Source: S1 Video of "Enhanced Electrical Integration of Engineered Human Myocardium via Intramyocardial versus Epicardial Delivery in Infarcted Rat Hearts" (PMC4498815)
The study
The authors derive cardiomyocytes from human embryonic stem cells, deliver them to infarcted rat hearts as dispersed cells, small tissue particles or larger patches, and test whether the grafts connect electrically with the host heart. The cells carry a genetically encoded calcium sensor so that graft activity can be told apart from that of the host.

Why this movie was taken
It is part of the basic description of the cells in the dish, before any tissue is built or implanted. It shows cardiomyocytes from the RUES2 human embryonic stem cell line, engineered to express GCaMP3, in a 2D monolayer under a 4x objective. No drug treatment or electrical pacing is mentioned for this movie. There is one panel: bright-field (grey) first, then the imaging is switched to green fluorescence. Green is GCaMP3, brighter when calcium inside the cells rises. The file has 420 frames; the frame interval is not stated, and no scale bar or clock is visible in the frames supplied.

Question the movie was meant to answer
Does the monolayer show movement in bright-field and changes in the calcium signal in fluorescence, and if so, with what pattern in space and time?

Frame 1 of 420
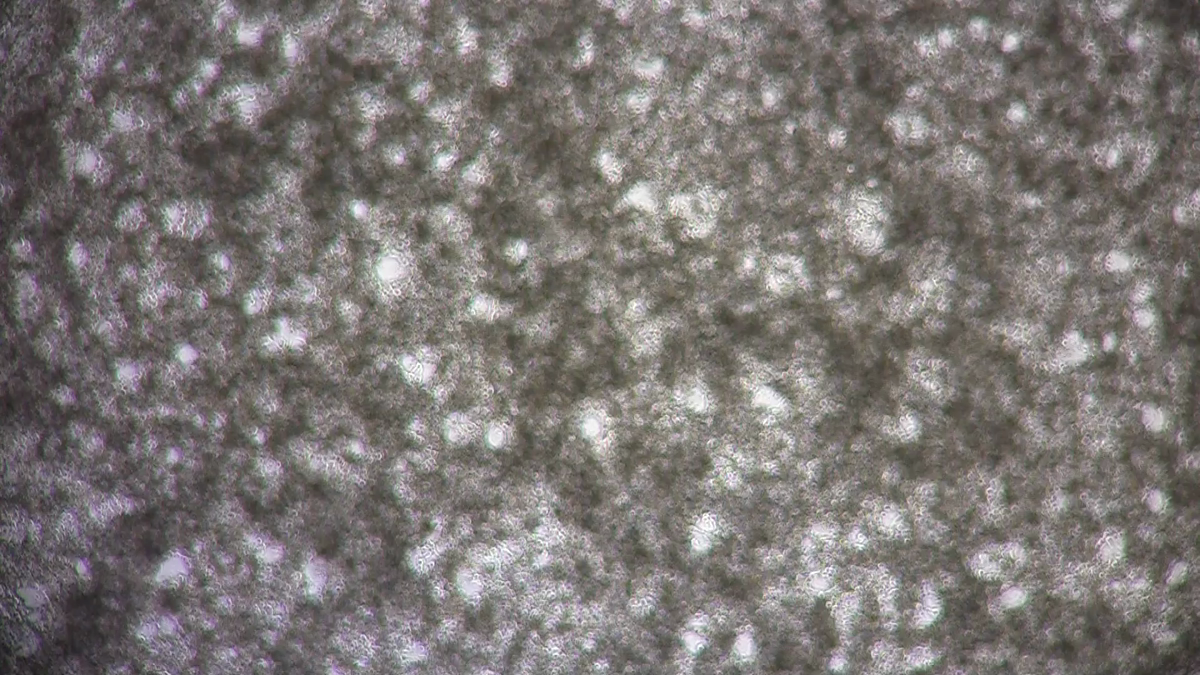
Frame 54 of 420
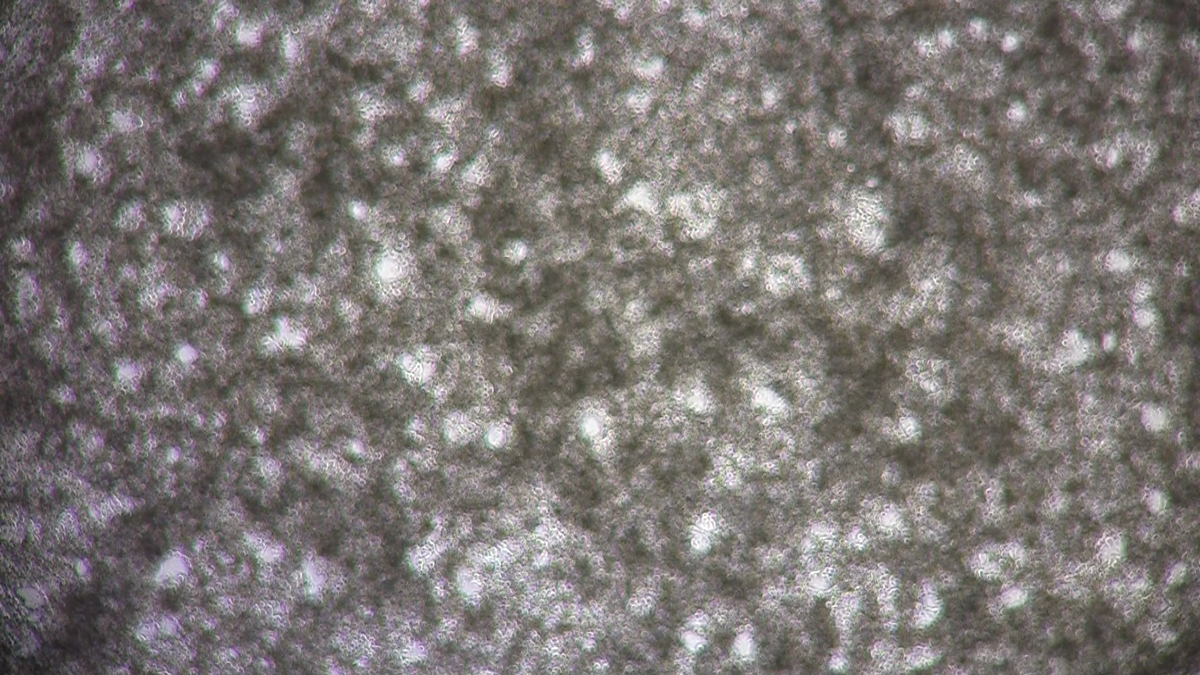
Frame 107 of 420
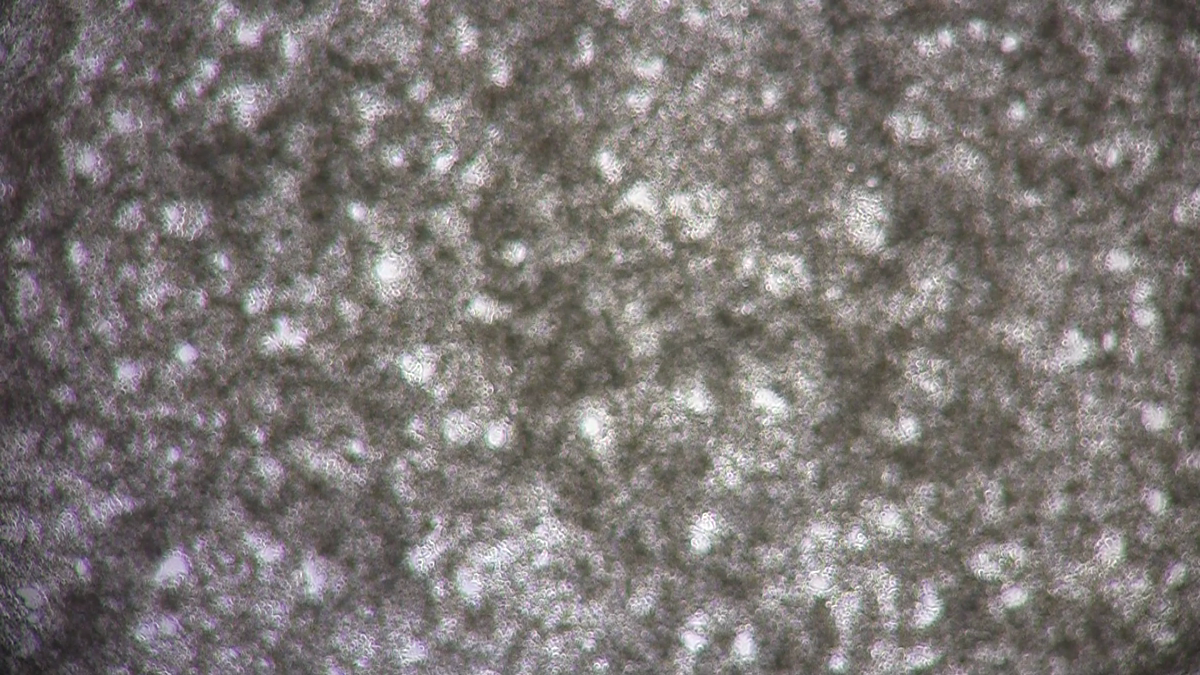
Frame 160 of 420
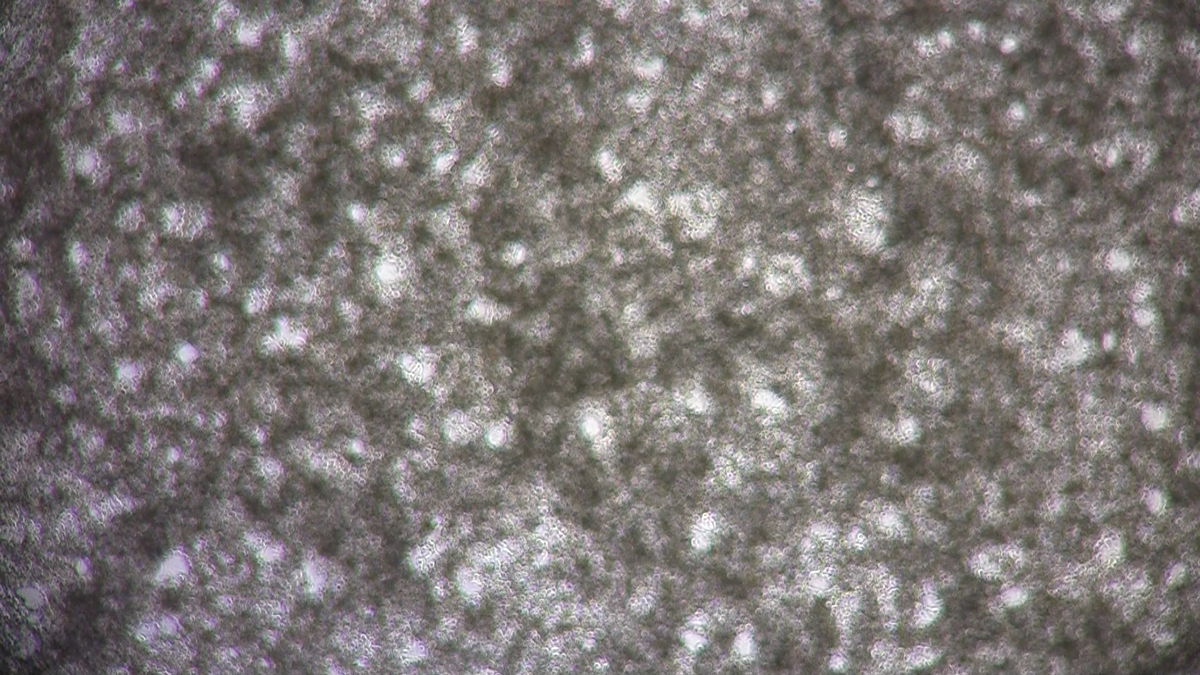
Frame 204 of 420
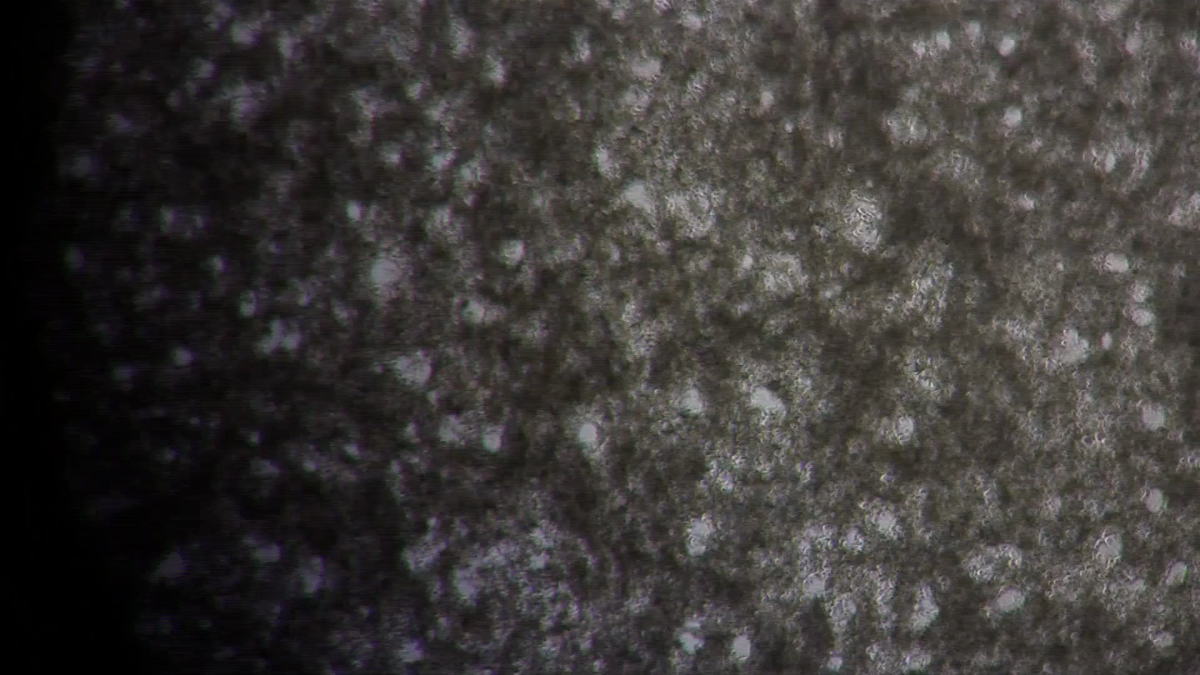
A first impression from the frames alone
Activation waves are packed so closely that a second front enters before the first has left. Seen: in both bright-field and GCaMP3, a new band appears at the lower left while the previous one still crosses the upper centre and right (frames 336, 360, 420). My notes put the spacing at about 1.4 mm if the paper's 4x microwell magnification applies, and the advance at about 50 µm per frame. Known: spacing times beat rate gives conduction velocity, and other hESC-derived sheets conduct at tens of mm/s (PMC5339708). Inference: at any ordinary spontaneous rate this sheet conducts at only a few mm/s, possibly because of inactivated sodium current with calcium-current-supported propagation, sparse gap junctions, or interspersed non-myocytes. This matters because the same cells are later judged on whether they couple to a host heart.

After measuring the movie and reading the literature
Heartbeat waves crowd together in a heart-cell sheet
In one dish of human stem-cell-derived heart cells, each beat crosses the sheet so slowly (about 1.5 mm per second if the file plays in real time) that the next beat has already entered before it leaves a field about 3.5 mm wide.

Heart muscle cells pass each beat to their neighbours, normally so fast that a field a few millimetres wide lights almost at once. This monolayer does not do that, and the first reader saw it correctly. What cannot be tested comes first: the frame rate is unstated, there is one monolayer movie, and there is no voltage, drug or staining data for this dish. Its cause therefore stays open.

Two or three wave crests are present in all 162 usable GCaMP3 frames and all 189 bright-field frames. Phase rises steadily from lower left to upper right through about 1.9 cycles, with about 57 frames from corner to corner against a beat every 27.5. Motion and calcium give the same direction and wavelength (498 and 496 px) and phase maps correlating at 0.999. Block shuffling abolishes the pattern. Eleven of 15 linked front segments are long and run at 17.8-18.9 px/frame; one short segment at the end of the file disagrees at 42.4. Local wavelength varies from 409 to 755 px.

The S2 microwells set the scale: spacing about 1.43 mm, advance about 52 um per frame. Cells of this kind beat at 1-2 Hz in 2D and followed pacing only to about 2.7 Hz (Fig 6). Speed is thus about 1.5 mm/s at 30 fps, and about 4 mm/s at most if this dish resembles those cultures.

Inside the study, one patch (S3, three beats) advances 547-1134 um per frame allowing for camera-scan bias, 10-22 times faster, with calcium transients of similar width. It also beats much less often, so recovery time may explain part of the gap. Fig 7 shows connexin 43 throughout the implanted patch, but no matching stain of the dish exists. The three graft movies show little phase spread (0.015-0.070 cycle), a weak test.

The nearest paper opened, on hiPSC-cardiomyocyte rings, already shows two waves at once and slowing to about 20 mm/s; hESC-cardiomyocyte sheets run at 35-120 mm/s. Slow conduction with weak coupling is an established kind. What is left is one unusually slow example in a 2D sheet.

Sparse junctions, non-myocytes (purity 50-94%), immaturity and re-entry outside the field all fit. The sodium- or calcium-current claim is untested, and the dish does not predict graft coupling: detected intramyocardial grafts coupled, following pacing to 5-6.5 Hz. The paper mentions the wave, not its spacing or speed, in the passages found.

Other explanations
1. One curved front: phase never reverses over about 2 cycles; circle fit hardly improves on a plane (0.0366 against 0.0377) with a centre far outside the field. 2%.
2. Wrong scale or playback speed, enough to reach tens of mm/s: against, S2 scale, Fig 6 ceiling, similar transient widths; for, unstated fps and no scale bar in S1. 5%.
3. Scan, lamp or compression artefact: horizontal streaks exist in some frames, but the front is oblique, takes 57 frames and agrees in two modes. 1%.
4. Phase wave among weakly coupled self-beating cells instead of true conduction: common period and stable wavelength argue against uncoupled cells; a lag this large could not persist if conduction were fast (inference). Not excluded. 15%.
5. Source is re-entry outside the field, not a pacemaker: compatible, source not visible. About 30%; concerns the source, not the speed.
6. Calcium-current conduction after sodium-channel inactivation: no data, cannot tell.

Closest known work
Nearest: PMC7070090 (opened): hiPSC-cardiomyocyte rings with GCaMP3 carrying up to two, rarely three, waves at once; about 20 mm/s in re-entry against 59 mm/s in rings without it. Same: several waves present together, slowing at short intervals. Different: 3D rings, re-entry, about 10 times faster.
PMC5339708 (opened): hESC-cardiomyocyte monolayers, about 35 mm/s at day 18 to 120 mm/s at day 28.
PMC4452796 (opened): neonatal rat monolayers, 0.15-0.66 s/cm on a re-entrant path (about 15-67 mm/s).
PMC4201087 (opened): review; uncoupling slows propagation, with block only after a more than 100-fold rise in junction resistance. General mechanism.
PMC6610482 (opened): quotes about 200 mm/s in hiPSC sheets.
PMC7210299 (opened) and PMC10487143 (opened): no slow speed in the passages searched.
Left as new: one example of a steady wave train near 1.4 mm spacing and an inferred few mm/s in a 2D hESC-cardiomyocyte sheet.

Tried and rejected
Single curved front; chance pattern; illumination artefact. File metadata unavailable. Frame-difference spikes at frames 31, 61, 91, 121, 151 hint at 30 fps but do not prove it. A coarse FFT gave 458 px because of its grid, against 496 px by phase fit, and no gradient in S3. The earlier "14 times faster" for S3 is narrowed to 10-22 times after the shutter test. S5 has the widest graft spread, 0.070 cycle, not interpreted because sites may scatter light or differ in depth. Ten searches found no stem-cell sheet at a few mm/s; older heart-culture work may lie outside this search.

